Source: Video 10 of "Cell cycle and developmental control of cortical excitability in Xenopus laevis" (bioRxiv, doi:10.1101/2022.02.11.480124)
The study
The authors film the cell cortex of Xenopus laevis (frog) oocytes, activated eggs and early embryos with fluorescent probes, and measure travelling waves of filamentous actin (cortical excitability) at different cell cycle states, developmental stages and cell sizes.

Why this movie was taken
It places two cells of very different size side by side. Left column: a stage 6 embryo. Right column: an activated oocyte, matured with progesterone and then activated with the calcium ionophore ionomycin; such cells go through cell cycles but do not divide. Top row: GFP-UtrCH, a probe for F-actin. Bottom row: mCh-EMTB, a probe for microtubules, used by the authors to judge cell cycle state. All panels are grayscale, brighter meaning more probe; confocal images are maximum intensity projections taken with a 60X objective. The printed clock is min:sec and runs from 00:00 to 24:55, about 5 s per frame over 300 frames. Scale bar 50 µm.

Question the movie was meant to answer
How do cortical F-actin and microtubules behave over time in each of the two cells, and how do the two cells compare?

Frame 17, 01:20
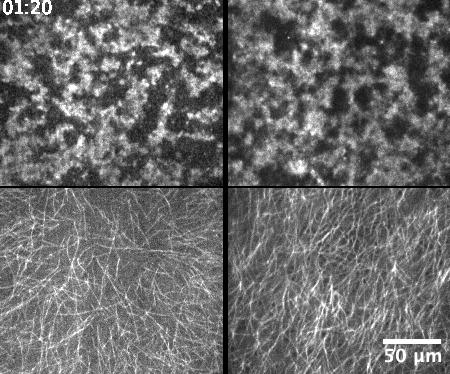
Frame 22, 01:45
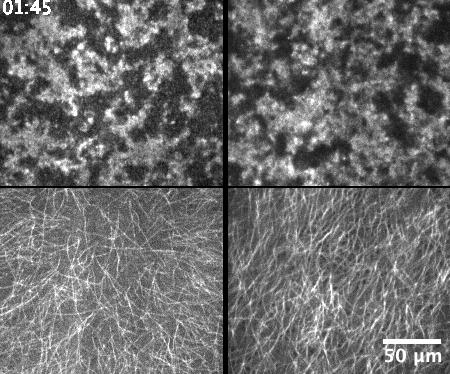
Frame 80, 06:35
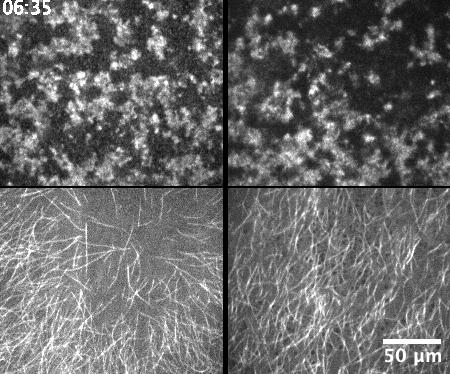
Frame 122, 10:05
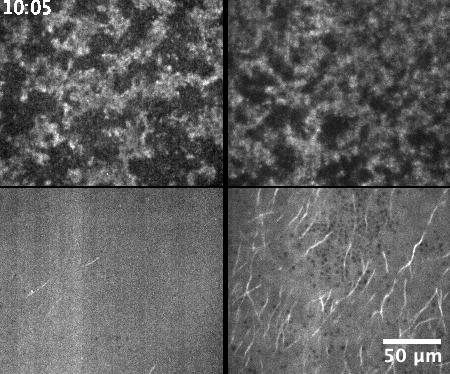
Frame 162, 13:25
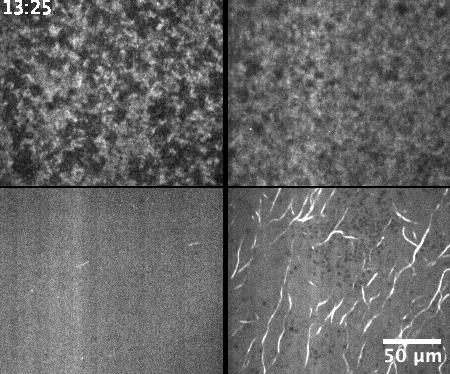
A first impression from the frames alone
The order of actin and microtubule change at mitotic entry looks reversed between the cells. In the embryo a nearly bare microtubule zone opens by 06:20-06:35, and most of the field is bare by 08:30, while F-actin clusters stay bright and patchy. In the oocyte F-actin is nearly cleared at 07:05 while the EMTB array is still dense, and strong microtubule thinning comes afterwards (07:45-10:05). My summary said both cells follow the same order; the sheets suggest that only the broad order is shared. Inference: the two networks may have different Cdk1 thresholds, and EMTB dose, cell size or stage could shift them. Actin clearing in the oocyte then cannot be a consequence of microtubule loss.

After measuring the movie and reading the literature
No sign that embryo reverses actin-microtubule order
In one frog egg, surface actin clearly thins about 75 seconds before the microtubules as division starts; in one smaller embryo cell actin thins around the same time as, and perhaps slightly before, the microtubules, so the order is not shown to be reversed.

Tests that the reversal claim needs come first. It needs several stage-6 cells, a second tubulin label, varied EMTB dose and a Cdk1 reporter. None can be run here: there is one oocyte and one embryo cell, each in one mitosis. The test that could be run, half-loss times on matched measures, does not show a reversal.

The oocyte half is right. Actin coverage drops from 50% to 17% of the cortex, half lost at frame 77, while the microtubules are half lost at about frame 92: a lead of about 75 s, with actin first in 12 of 12 tiles.

In the embryo, a bare microtubule zone does open by frames 77-80 while actin stays patchy. Yet actin is thinning too, by about a third, well outside its interphase fluctuation. Across the field actin is half lost near frame 85 and microtubules near 95. That lead is not secure. The interval includes zero (-5 to 15 frames), microtubules go first in 4 of 12 tiles, the median tile lag is 2.5 frames, and thresholds on the brightest pixels give a lag of 3, 0 or -1. In the zone that bares first the two are level, 82 against 79-82. So the embryo reads as near-simultaneous or slightly actin-first.

Why did it look reversed? Coverage falls early and contrast falls late in both cells: spatial contrast is half lost at frames 112 and 120, after the microtubules. The reader noted coverage in the oocyte and persisting bright patches in the embryo. Depth adds to it: the embryo loses 97% of its filament signal but a third of its actin coverage; the oocyte loses 61% and two thirds, keeping thick bundles. This is inference about perception, resting on measured curves.

The oocyte part is plotted in the paper: in Figure 3B''' occupancy falls before, and bottoms at, the EMTB-defined entry in 5 of 5 mitoses of one oocyte. The text says stage-6 changes are subtle and nocodazole leaves waves largely unchanged. In Movie 8, one nocodazole-treated embryo repeats the actin dip in 3 of 3 mitoses. That oocyte actin clearing does not need microtubule loss is therefore supported, but not new. Different Cdk1 thresholds are untested.

Movies 6, 7 and 10 show the same oocyte mitosis, so they are no repeats, and the Movie 6 and 10 scale bars disagree about 1.6 fold. Whether the lead shortens in small cells stays open.

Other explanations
1. True reversal, microtubules first in the embryo (about 8%): for, 4 of 12 tiles and 1 of 7 thresholds (by 1 frame); against, field lag +9 to +10, 8 of 12 tiles, 5 of 7 thresholds clearly positive or +3 and one tie.
2. A shorter or zero actin lead in the embryo (about 45%, compatible with the best explanation): 10 (-5 to 15) vs 15 (11 to 20) frames overlap; tile medians 2.5 vs 15.5 suggest a difference, but with one cell each.
3. EMTB dose or bundling prolongs oocyte filaments (about 40% as a contributor): thick filaments persist, floor 0.08 vs 0.006. This could lengthen the oocyte lag. Needs varied dose or another tubulin label; cannot be run. Methods list 50 ng/nl mCh-EMTB mRNA for oocytes; the mCh-EMTB dose of this embryo is not stated.
4. Bare zone as a pre-existing gap between asters: partly true by eye, but filament fraction there still falls 0.196 -> 0.004.
5. Bleaching, focus, splice: not main causes; coverage partly recovers (embryo to 0.46, oocyte above baseline) and frame alignment to Movie 6 is constant. Some bleaching is not excluded.
6. Oocyte actin clearing caused by microtubule loss: disfavoured, since actin leads in this 1 oocyte and 3 of 3 mitoses in 1 nocodazole-treated embryo still show an actin dip.

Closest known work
Nearest: the source preprint 10.1101/2022.02.11.480124 (opened), same oocyte event with occupancy and amplitude against EMTB; left over is only the cell-to-cell order comparison, which here gives no reversal. PMC10918254 (opened passages): wave changes keyed to cell cycle; no microtubule order in passages read. PMC5636809 (opened passages): starfish surface contraction waves unaffected by nocodazole, cdk1-controlled; different species and contraction at meiotic exit. PMC7755385 (opened passages): microtubule depolymerisation waves at mitotic entry in Xenopus extract; no actin order. PMC9206115, PMC4905281: titles and openings only.

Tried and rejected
My first version claimed actin at or before microtubules in both cells; narrowed after the bounded tile test gave 4 of 12 embryo tiles with microtubules first and bright thresholds gave no lead. Unbounded embryo coverage search gave an unusable interval, 76-171. Embryo Otsu coverage: half-loss 76, but a dip of only 0.42 -> 0.35. Movies 6 and 7 as independent repeats: rejected by template matching. Movie 8 net-loss detector found no peak even in visible mitoses, so its negative does not count; mean and SD minima used instead. First scale-bar measurement failed and was redone. Not runnable: more stage-6 cells, Cdk1 reporter, EMTB dose series, independent tubulin label.

